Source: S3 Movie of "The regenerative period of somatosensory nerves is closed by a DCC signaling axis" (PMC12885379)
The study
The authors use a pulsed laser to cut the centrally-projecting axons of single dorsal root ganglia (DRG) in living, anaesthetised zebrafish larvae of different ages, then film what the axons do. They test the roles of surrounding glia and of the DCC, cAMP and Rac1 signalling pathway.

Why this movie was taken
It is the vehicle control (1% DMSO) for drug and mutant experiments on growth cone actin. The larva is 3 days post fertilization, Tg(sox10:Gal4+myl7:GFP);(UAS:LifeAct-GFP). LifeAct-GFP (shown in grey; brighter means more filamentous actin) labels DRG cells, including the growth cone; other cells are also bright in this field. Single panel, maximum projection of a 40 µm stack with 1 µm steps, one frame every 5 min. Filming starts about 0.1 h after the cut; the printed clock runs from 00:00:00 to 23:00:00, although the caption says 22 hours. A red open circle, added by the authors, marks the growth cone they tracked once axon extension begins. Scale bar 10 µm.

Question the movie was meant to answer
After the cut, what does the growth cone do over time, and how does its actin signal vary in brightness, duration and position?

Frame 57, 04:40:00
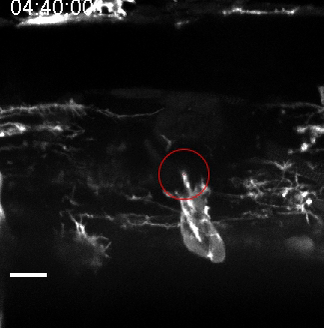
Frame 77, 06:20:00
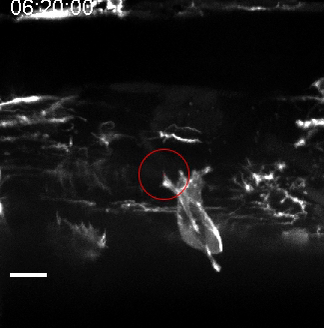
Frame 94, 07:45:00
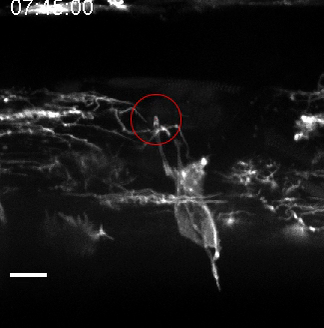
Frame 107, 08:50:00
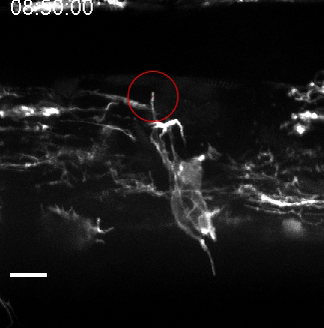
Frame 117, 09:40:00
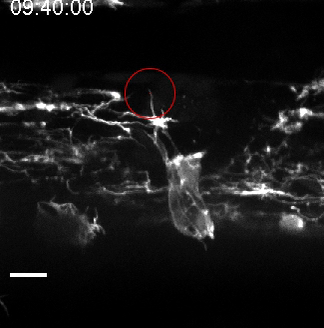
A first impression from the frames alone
Isolated actin-rich star forms in the gap about two hours before the axon reaches it. A short isolated segment brightens into a star by about 05:10 and sends out lengthwise arms, with no resolved cell body or continuous link to the tract at first. The tracked axon reaches this spot at 07:10 to 07:15 and pauses. The star then becomes the brightest actin focus for hours, and later shifts and withdraws along the tract. It could be an oligodendrocyte-lineage process marking the entry zone, an out-of-plane cell reaching into the gap, or a surviving severed axon segment that reactivates. It could be a target or a barrier. Its brightness could also be mis-scored as a growth cone actin concentrate.

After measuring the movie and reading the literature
Neighbouring cell's process reaches gap before axon
After the sensory nerve was cut, in two of six filmed animals a bright branching tip, apparently a process from a neighbouring labelled cell, sat in the empty gap before the regrowing axon got there; whether it affects the axon is untested.

Nothing in these movies identifies the star's lineage, shows contact in depth, or tests its effect on the axon. What can be counted is this: a bright tip waits in the gap ahead of the regrowing axon in 2 of 6 movies, S3 and S7.

When a ganglion's central axon is cut, the laser leaves a gap between ganglion and cord tract. In S3 a star grows there from 11 px at 04:25 to 99 px at 05:15 and 234 px at 06:05, while the axon tip is mostly 10-15 um away; the axon reaches it at 07:10. It is not a splice, drift or focus jump.

Two details of the first reading need correcting. The star is not a piece that lights up alone: a faint line enters from the left at frame 41, advances about 10 um in 15 min, then shortens to the spot that becomes the star. A leftward link shows at frames 67-82 and measures 15-28 grey levels at frames 68-76 against 4-5 in a control strip, but it is near background at frames 43-49 and 56-64. Later the mass withdraws leftward along the tract. And the pause is short: about 30-35 min near the star, then the axon extends up to 14 um past it in projection.

The best reading is the exploratory tip of a neighbouring labelled cell, probably oligodendrocyte lineage. S7 is the strongest support: a stellate cell sends out a process whose tip branches above the growth cone and becomes a bulb that lasts for hours. S6 shows a cell body meeting the growth cone, a related event. S4, S5 and S9, viewed every 3-4 frames for the first 10-13 h, show no waiting star. So this happens sometimes, not always. A spinal neuron's growth cone remains possible; a reactivated cut axon is unlikely.

The two axons behaved differently, passing the tip in S3 and turning aside in S7, so neither target nor barrier is supported.

The paper does not describe this in the passages read or in Figs 2, 5 and 6. Oligodendrocyte-lineage processes contacting the developing entry zone are already known with this reporter (PMC9207214); only the post-injury timing is left as new. One caution: bright neighbours can enter the tracked spot. In S3 the overlap is brief and its effect depends on the disc size assumed.

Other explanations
1. Surviving severed axon segment that reactivates, about 7%. For: it lies where the cut axon used to be and looks isolated at f56-64. Against: nothing bright is resolved there in the sampled frames before f41, a front moves in at f41-44, and it later withdraws into the leftward tract.
2. Growth cone of a spinal neuron, or of a neighbouring ganglion's axon, labelled by the same line, about 20%. For: growth-cone-like tip running lengthwise. Against: many-branched retracting brush at f130-150 and the stellate parent cell in S7. Shape alone cannot exclude it.
3. Out-of-plane cell rising into the stack, about 5%. For: the link fades in and out. Against: lateral entry, no soma appears.
4. Acquisition or display artefact, about 1%. Against: growth over more than 20 frames, no repeated frames.
Target or barrier: untested. In S3 the axon tip shifts toward the star's x position and passes on within about 35 min; in S7 the growth cone stays below for hours and then turns left at f162-165. Two events, two outcomes.

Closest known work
Nearest, opened in passages: PMC9207214. Same reporter, uninjured 48-72 hpf fish: an oligodendrocyte-lineage cell extends a process that contacts the entry zone after the pioneer axon enters; it also reports sox10+ cells responding to an ablated non-sensory oligodendrocyte. What is left as new: timing after injury only, a tip in the gap before the regrowing axon arrives, in 2 of 6 movies, with lineage unproven.
PMC6996490, opened in passages: same lab, root avulsion, same LifeAct line; growth cone actin peaks; no such star in the passages read.
PMC4181976, abstract only: oligodendrocyte progenitors extend processes through the motor exit point and retract on contact with root glia; different nerve, no injury.
PMC8139830, abstract only: mouse dorsal root axons stop at the entry zone.

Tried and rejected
Severed-segment idea: not the leading one, because a front enters from the left at f41-44. Long pause or firm barrier: rejected for S3, circle past the star within about 35 min. General occurrence: not supported, S4, S5 and S9 are negative on a denser look. Mis-scoring as an axon actin peak: I summed signal in assumed discs of 8 and 14 px, since the authors' region size is unknown. With 8 px, the disc near the star reads 1.05-1.94 times the movie mean at f87-89 and f92-94, and a 20-min event (f92-95) passes the 4-frame rule; with 14 px no such event falls at f87-94. Contamination is therefore possible but depends on disc size. In S6 the circle from f70 sits on a bright mass abutting a labelled cell body; I cannot show which cell owns it.

